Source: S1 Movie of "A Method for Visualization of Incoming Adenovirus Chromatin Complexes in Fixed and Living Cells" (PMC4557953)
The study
The authors develop imaging tools for the genome of human adenovirus type 5 after it enters host cells. In the virus particle the DNA is packed with viral core proteins, mainly protein VII. They test whether a fluorescently tagged cellular chromatin protein, TAF-Iβ, known to bind protein VII, can serve as a marker in living cells.

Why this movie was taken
It is the live test of the wild-type tagged protein. Human U2OS cells were transiently transfected with EGFP-TAF-Iβ (wild type) and, 24 h later, mock-infected (upper panels, "Mock") or infected with Alexa594-labelled Ad5-GFP, a replication-deficient, E1-deleted vector that carries a GFP gene (lower panels, "3 hpi"). Left panels, green: EGFP. Right panels, magenta: the Alexa594 dye on the virus particles. Cells with modest EGFP-TAF-Iβ expression were chosen. Spinning-disk confocal, 100x objective, 37 °C; filming at 3 h post infection, one frame every 3 s for 3 min (61 frames). No scale bar is given.

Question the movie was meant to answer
How is EGFP-TAF-Iβ distributed in living mock-infected and infected cells, and how does the signal behave over time?

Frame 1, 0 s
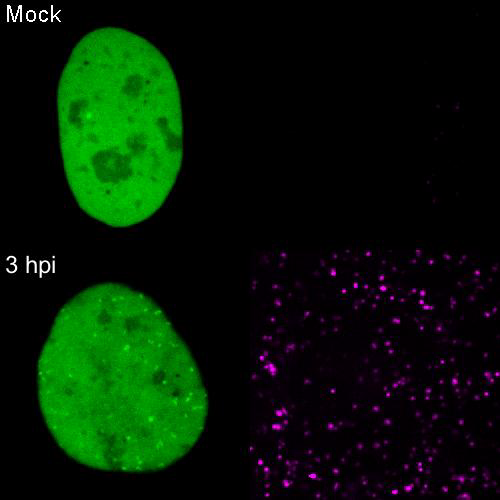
The system is two living U2OS nuclei, one mock-infected and one three hours into adenovirus infection. TAF-Iβ is a mostly nuclear, acidic histone chaperone; in other work it forms ternary complexes with protein VII on incoming genomes [PMC8826800]. Also from other work, incoming Ad5 escapes endosomes, travels along microtubules to nuclear pores and comes apart there, so that DNA still packed with protein VII enters the nucleus while most capsid protein stays outside. The Alexa594 dye therefore reports particles or capsid remnants, not the genome; the movie tests whether EGFP-TAF-Iβ can report the genome.

In the mock nucleus, EGFP-TAF-Iβ fills the nucleoplasm almost evenly and is depleted from large areas that are probably nucleoli, as expected for a largely mobile pool. One small focus beside such an area warns that not every spot need be viral. In the infected nucleus, the chaperone has also gathered into dozens of small foci, many near the nuclear edge, over a persisting diffuse pool. These are probably imported protein VII–DNA complexes; in U2OS cells import largely levels off by about 2 h [PMC8826800], and the E1-deleted vector is replication-deficient, so they would be incoming genomes rather than replication centres. The cytoplasm is dark, so GFP made from the vector adds nothing visible. Abundant Alexa594 particles confirm heavy virus exposure. Some overlie the nuclear area, but this frame alone cannot show whether they are inside it.

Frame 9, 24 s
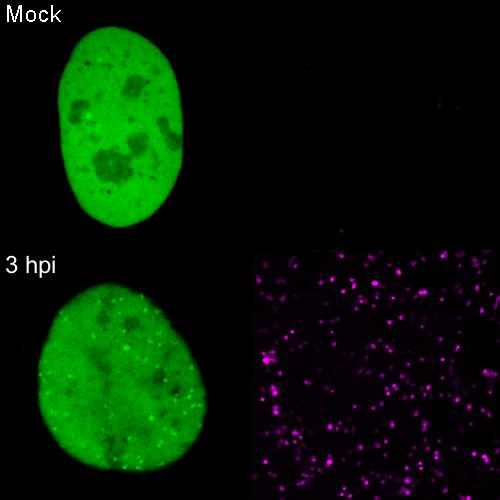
The infected nucleus holds TAF-Iβ at discrete sites for at least tens of seconds. Many foci, including those along the nuclear edge, can be followed with displacements of about 1% of the nuclear width, while a few brighten or fade, probably by shifting through the thin optical section. This fits protein VII–DNA complexes confined by surrounding chromatin rather than diffusing freely. A lasting focus need not contain the same TAF-Iβ molecules throughout, since they could exchange with the persisting diffuse pool.

Alexa594 particles behave less uniformly. Some over the nuclear area stay in place, but many around it change position between successive images, and a few appear briefly elongated, as expected if they moved during exposure. Motor transport along microtubules is likely, though microtubules are not labelled. Most TAF-Iβ foci have no particle at the matching position, and the few overlaps are about as many as chance would give, consistent with genomes separated from labelled capsid.

The mock nucleus keeps its even pool and bright focus, and a second, fainter one begins to show nearby, so persistence alone does not identify a viral genome.

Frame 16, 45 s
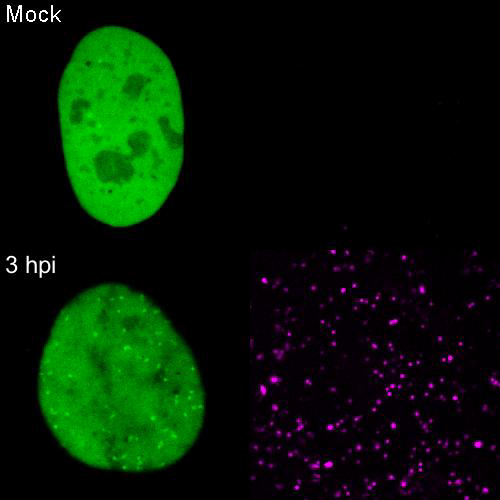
Over these 21 s the infected cell shows two kinds of mobility. TAF-Iβ stays at largely the same nuclear sites: the scattered interior foci and those along the right and lower nuclear margin keep nearly the same arrangement, with no clear fusion, splitting or long-range travel. This strengthens the view that the underlying complexes, probably protein VII–DNA, are held by chromatin or its surroundings.

The Alexa594 particles split into two groups. A cluster over the central-right nuclear area keeps its pattern, whereas particles beside the left nuclear edge rearrange between successive images. The mobile ones are probably cytoplasmic and motor-driven; the steady ones may be docked on the nuclear envelope, though depth is unresolved.

Foci in the infected nucleus brighten or dim slightly, but nucleolar outlines also change in both nuclei, so small shifts in depth could explain this without gain or loss of TAF-Iβ. In the mock nucleus the first focus has dimmed while its neighbour has strengthened, as two spots at different depths would do; the rest of the pool stays even.

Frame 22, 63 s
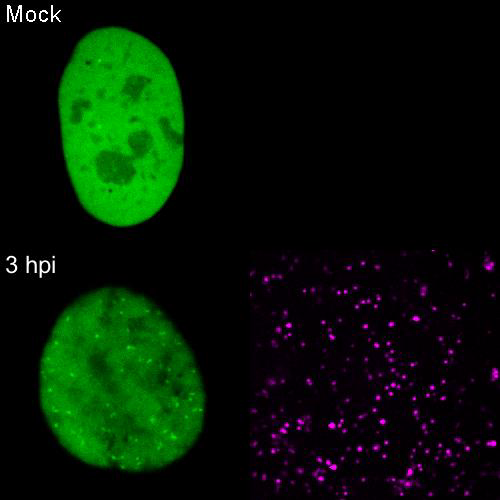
The infected nucleus keeps its TAF-Iβ foci in place for over a minute while the optical section begins to leave its middle. Between 45 and 63 s the upper foci shift one way and the lower foci slightly the other, each by about 1% of the nuclear width or less, largely keeping their spacing. Part of this small displacement is therefore a slight turn or tilt of the whole nucleus, which strengthens the case that the presumed protein VII–DNA complexes are tethered to or caged by chromatin.

The diffuse TAF-Iβ pool is now about a fifth dimmer than at the start, whereas Alexa594 particles over the nucleus have grown brighter. Opposite changes in two labels suggest that the section is moving toward the nuclear surface, where those particles probably lie. The TAF-Iβ-poor area left of centre becoming rounder and darker, and a notch at the lower edge, fit this better than chaperone redistribution.

Outside the left nuclear edge, two bright Alexa594 particles leave their earlier positions within seconds, consistent with cytoplasmic transport, while the cluster over the nucleus largely holds its pattern. The mock nucleus stays even, with only faint foci, so dozens of persistent foci remain particular to the infected cell of this pair.

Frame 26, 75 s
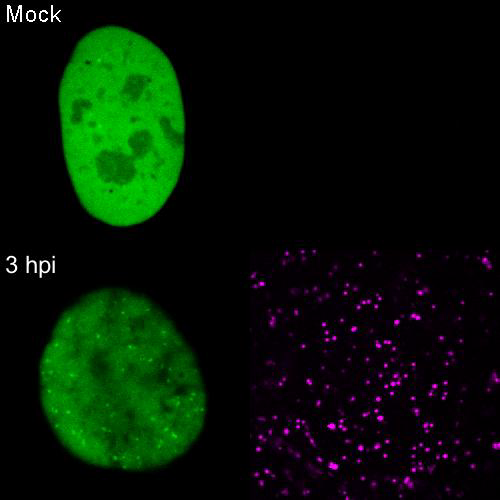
The infected nucleus keeps TAF-Iβ at the same sites while the optical section moves further toward the nuclear surface. The paired foci in the interior and the cluster along the right margin keep their arrangement, still consistent with protein VII–DNA complexes held in place by chromatin. By 75 s the diffuse pool has fallen to about 70% of its starting brightness, TAF-Iβ-poor patches near the right margin are more distinct and the upper right edge softens. The lower notch is no longer evident, which favours a shifting optical plane over lasting remodelling. Bleaching can explain little of this, because the mock pool has lost only a few per cent. None of it requires TAF-Iβ to leave the nucleoplasm for the foci.

Alexa594 particles over the nucleus brighten as the pool dims, so many probably sit at or near the nuclear envelope rather than among the foci. Outside the left nuclear edge, particles regroup within 3–6 s, probably through cytoplasmic transport, whereas the cluster over the central-right nucleus mostly stays. The local nuclear foci are therefore not following the mobile capsids. The mock nucleus remains essentially unchanged.

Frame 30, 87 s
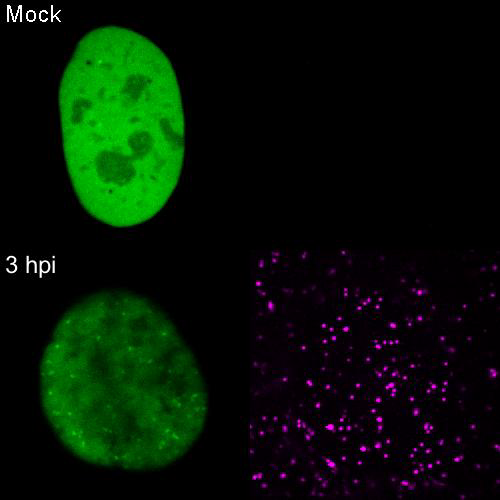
The infected nucleus still holds TAF-Iβ at the same sites, and the changes around them look optical rather than molecular. The left-margin foci, the lower-right cluster and several interior foci can be followed throughout. By 87 s the diffuse pool has fallen to little over half its starting brightness, many interior and lower-edge foci have dimmed with it and the nuclear outline has shrunk by about a tenth. Alexa594 particles over the nucleus are meanwhile about 60% brighter than at the start, and those around it dimmer. All of this fits a section now close to the rounded surface of the nucleus, with capsids lying on it. No focus visibly merges, splits or travels far.

The Alexa594 particles beside the left nuclear edge keep rearranging, and one leaves a faint streak, consistent with transport. Over the nucleus, the central-right cluster roughly holds, but a bright particle in the upper part shifts sideways between 81 and 84 s by about 4% of the nuclear width, more than neighbouring TAF-Iβ foci do. It is probably on the cytoplasmic side of the envelope, so overlying the nucleus does not imply docking or import. The mock nucleus is essentially unchanged.

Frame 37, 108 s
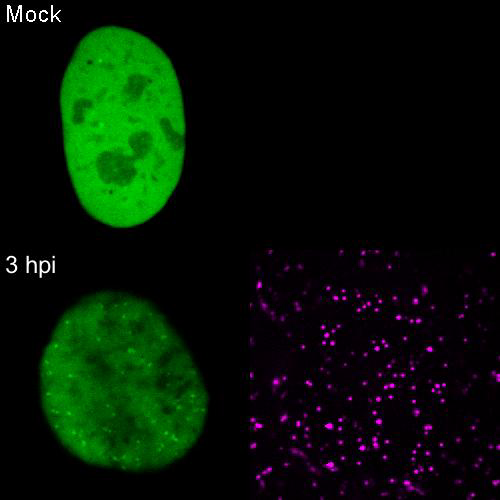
The infected nucleus still keeps TAF-Iβ at fixed sites while capsids over the same nucleus move, so the two labels behave independently. Foci along the left margin, in the lower-right cluster and in parts of the interior hold their arrangement, as expected for protein VII–DNA confined by chromatin. The diffuse pool is dimmest at about 99 s and partly recovers by 108 s, when several interior foci look crisper and the TAF-Iβ-poor patches near the right margin reappear; a reversal shared by foci and pool again favours a moving focal plane over recruitment.

Over the upper-left nucleus, one bright Alexa594 particle travels roughly a seventh of the nuclear width between 87 and 93 s, passing close to its neighbours, then reverses for half that distance and stays almost still from 99 s. This run, reversal and pause probably reflects bidirectional motor transport in cytoplasm above or below the nucleus. Its neighbours and a nearby diagonal row barely rearrange, so those particles may be docked or simply stalled. The central-right cluster, steady until now, shifts locally. The mock nucleus is essentially unchanged.

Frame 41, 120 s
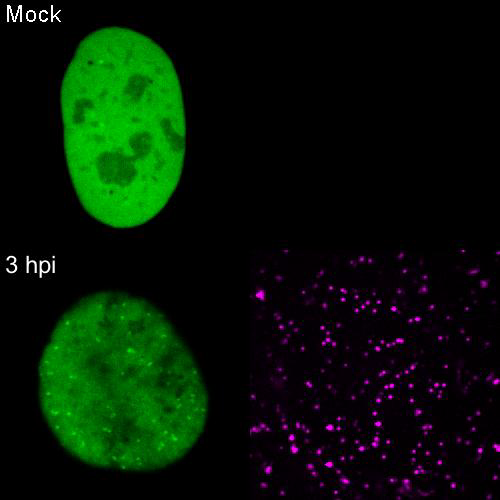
A capsid runs inward across the infected nucleus while the TAF-Iβ foci beneath keep their sites. Starting near the right margin, a bright Alexa594 particle moves slowly until 111 s, covers about a sixth of the nuclear width by 117 s, then stops beside a small group. If this nucleus is 15–20 µm wide, the speed is roughly half a micrometre per second, within the 0.2–2 µm/s measured for directed adenovirus motion on microtubules in other work [PMC3185697]. The run is therefore probably motor transport in cytoplasm above or below the nucleus. No TAF-Iβ focus follows it.

Over the upper-left nucleus, the bright particle that had run and reversed starts to move again between 117 and 120 s, so its rest was only a pause; the four particles around it and the neighbouring diagonal row still hold and remain better candidates for docking. Streaked particles outside the left edge also keep moving.

The interior TAF-Iβ foci and the left-margin and lower-right groups keep their arrangement, still fitting chromatin-confined protein VII–DNA. The diffuse pool goes on recovering, and TAF-Iβ-poor areas near the top sharpen, probably through focal drift. The mock nucleus is essentially unchanged.

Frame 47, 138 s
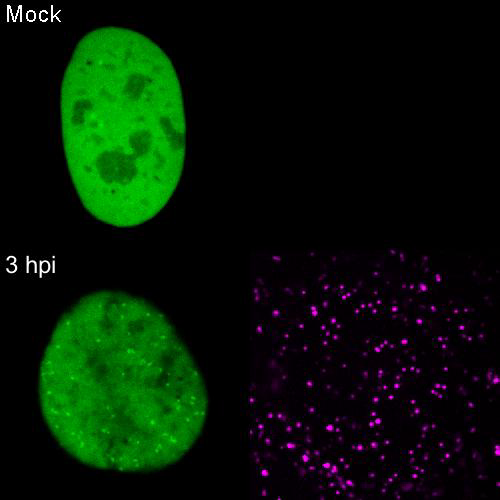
The infected nucleus keeps TAF-Iβ gathered at the same sites past two minutes, still as expected for protein VII–DNA complexes caged or tethered by chromatin. The left-margin, interior and lower-right foci retain their arrangement, with no fusion or long-range travel. Several interior foci look finer by 138 s, but the diffuse pool has also recovered to more than four fifths of its starting brightness and the TAF-Iβ-poor areas change, so a focal plane moving back into the nucleus remains likelier than new recruitment.

The capsids behave differently. Over the upper-left nucleus, one bright Alexa594 particle reaches the far side of its small group by 123 s, turns back and passes along it to the opposite end by 129–132 s, while the four other members hardly move until about 135 s. One probably motor-driven capsid thus explores among stationary ones. Near the upper right nuclear margin, the inner of two neighbouring particles fades in place by 135 s while the outer one stays, as expected if the inner one leaves the section. A chain across the central-right nucleus also loses its oblique line late on, whereas a compact group further right largely holds, so the latter remains plausibly docked or stalled.

The mock nucleus stays mostly even, with two faint foci beside a probable nucleolus and a third farther off.

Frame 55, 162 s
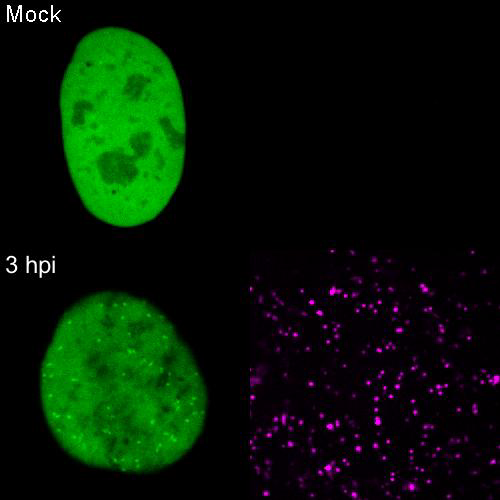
A capsid probably travels from the cytoplasm to the edge of the infected nucleus, while TAF-Iβ stays at its nuclear sites. A bright Alexa594 particle above the nucleus moves little from 141 to 150 s, then heads inward, covering about an eighth of the nuclear width by 153 s. It slows and nearly stops just outside the upper-left margin by 159–162 s, close beside a second particle. Using the earlier assumed nuclear width, the fast phase is roughly 0.6–0.8 µm/s, which suits motor transport along a microtubule. At its end the particle may be docked, or only paused.

The diagonal row, the compact right-hand group and a central column over the nucleus mostly hold, whereas nearby particles rearrange. No TAF-Iβ focus copies these movements. Foci near the lower-left margin brighten slightly to about 147 s and then fall back; the diffuse pool rises and falls in the same period, so a focal shift remains likelier than new genome arrival.

The mock nucleus loses its second faint focus by about 153 s, through dispersal or a depth change, but keeps the first one beside the probable nucleolus.

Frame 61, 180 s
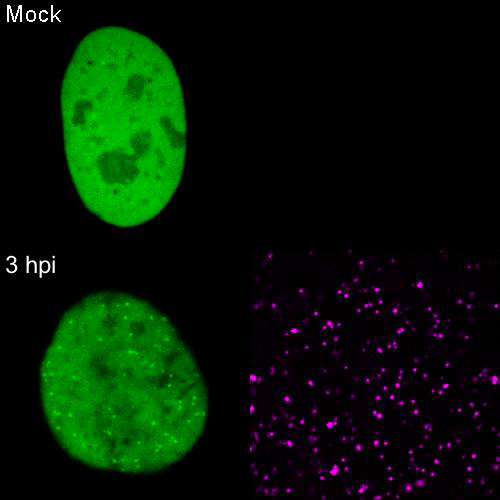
The infected nucleus ends three minutes of filming with TAF-Iβ at the same interior, left-margin and lower-right sites, still without visible fusion or long-range travel. About forty foci can be followed from start to end, finishing typically within a few per cent of the nuclear width of where they began. Lower-left foci change little in this last interval, so nothing suggests new genome arrival. Thin TAF-Iβ-poor lines appear near the right margin, probably envelope folds or chromatin boundaries entering a shifting optical section.

Capsids keep moving. No bright Alexa594 particle remains at the upper-left margin site by 171 s, so the earlier possible docking was probably a pause. A bright particle joins the small group just inside that margin by 171 s and stays to 180 s. The central column holds until 174 s, then rearranges, and the compact right-hand group changes shape too; the diagonal row largely persists.

The mock nucleus stays even apart from its lasting focus. Together, this supports TAF-Iβ as a live marker of confined, probably protein VII-bound genomes, although no viral DNA or protein VII label confirms it here.

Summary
In other work, incoming Ad5 comes apart at nuclear pores and DNA packed with protein VII enters the nucleus; TAF-Iβ, a histone chaperone, forms complexes with protein VII on those genomes [PMC8826800]. From 0 to 180 s, the mock nucleus keeps TAF-Iβ nearly even and low in probable nucleoli, with one lasting focus and two fainter ones that come up later and weaken. The infected nucleus holds dozens of foci over a diffuse pool from the first frame. Left-margin, interior and lower-right groups keep their arrangement throughout; about forty foci can be followed to the end. The pool dims to about half by 99 s and recovers to nearly 90% by 144 s, while Alexa594 particles over the nucleus do the opposite. The optical section thus probably moves toward the nuclear surface and partly back, and many of those capsids probably lie on that surface. No focus visibly fuses, splits or travels far, which suits protein VII–DNA confined by chromatin. Alexa594 capsids behave independently: one runs over the nucleus at 87–93 s, reverses, pauses and moves on from 120 s; another runs inward at 111–117 s; a third runs to the nuclear edge at 150–153 s, probably driven by motors, and has left by 171 s.

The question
The movie answers it clearly for this pair of cells. In the mock cell, EGFP-TAF-Iβ is nucleoplasmic and almost uniform (0, 63, 138 and 180 s). In the infected cell, part of it gathers in many small foci, some at the nuclear margin and some inside, while a diffuse pool remains. The foci persist for three minutes with only small local movements; brightness changes are mostly shared with the pool and partly reversible (63, 99 and 144 s). They overlap labelled capsids no more than chance would give. Whether the foci are viral genomes is answered only partly. Their number fits infection, and in the paper's S2 movie the mutant EGFP-TAF-IβPME shows no comparable foci in an infected nucleus surrounded by capsids, so the foci depend on the intact chaperone. But no DNA or protein VII label is shown, and there is one cell per condition. In other work on live U2OS cells, most TAF-Iβ dots free of capsid had restricted mobility and appeared anchored to chromatin, and uninfected cells had some basal dots [PMC8826800].

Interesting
1. The infected nucleus has a patchier diffuse pool and less distinct nucleolar gaps than the mock nucleus (63 and 180 s). Infection might redistribute TAF-Iβ or reorganise chromatin, but the patchiness grows as the focal plane moves, so depth is the simpler explanation; cell variation could add to it. Confidence is low. Z-stacks of many cells with DNA and nucleolar markers would test it.

2. A diagonal row of Alexa594 particles over the upper nucleus largely persists while nearby capsids run, reverse and pause. These may be capsids docked at pores, or merely stalled. Their place near the nuclear surface is fairly likely, because capsids over the nucleus brighten whenever the pool dims; docking itself is a low-confidence guess. In the S2 movie capsids also line a deep fold of the nucleus, so capsids seen within a nuclear outline can still be outside it. Labelling pores and microtubules in 3D, and adding nocodazole, would separate docking from stalling.

3. Foci keep their positions while a soluble-looking pool surrounds them. Each may be a stable genome scaffold with TAF-Iβ exchanging on it. I am fairly sure of the confinement: after drift correction, focus displacement grows much more slowly than free diffusion would allow, and less than that of capsids over the same nucleus. Exchange is a guess. 3D tracking would measure confinement, and photobleaching single foci would test exchange.

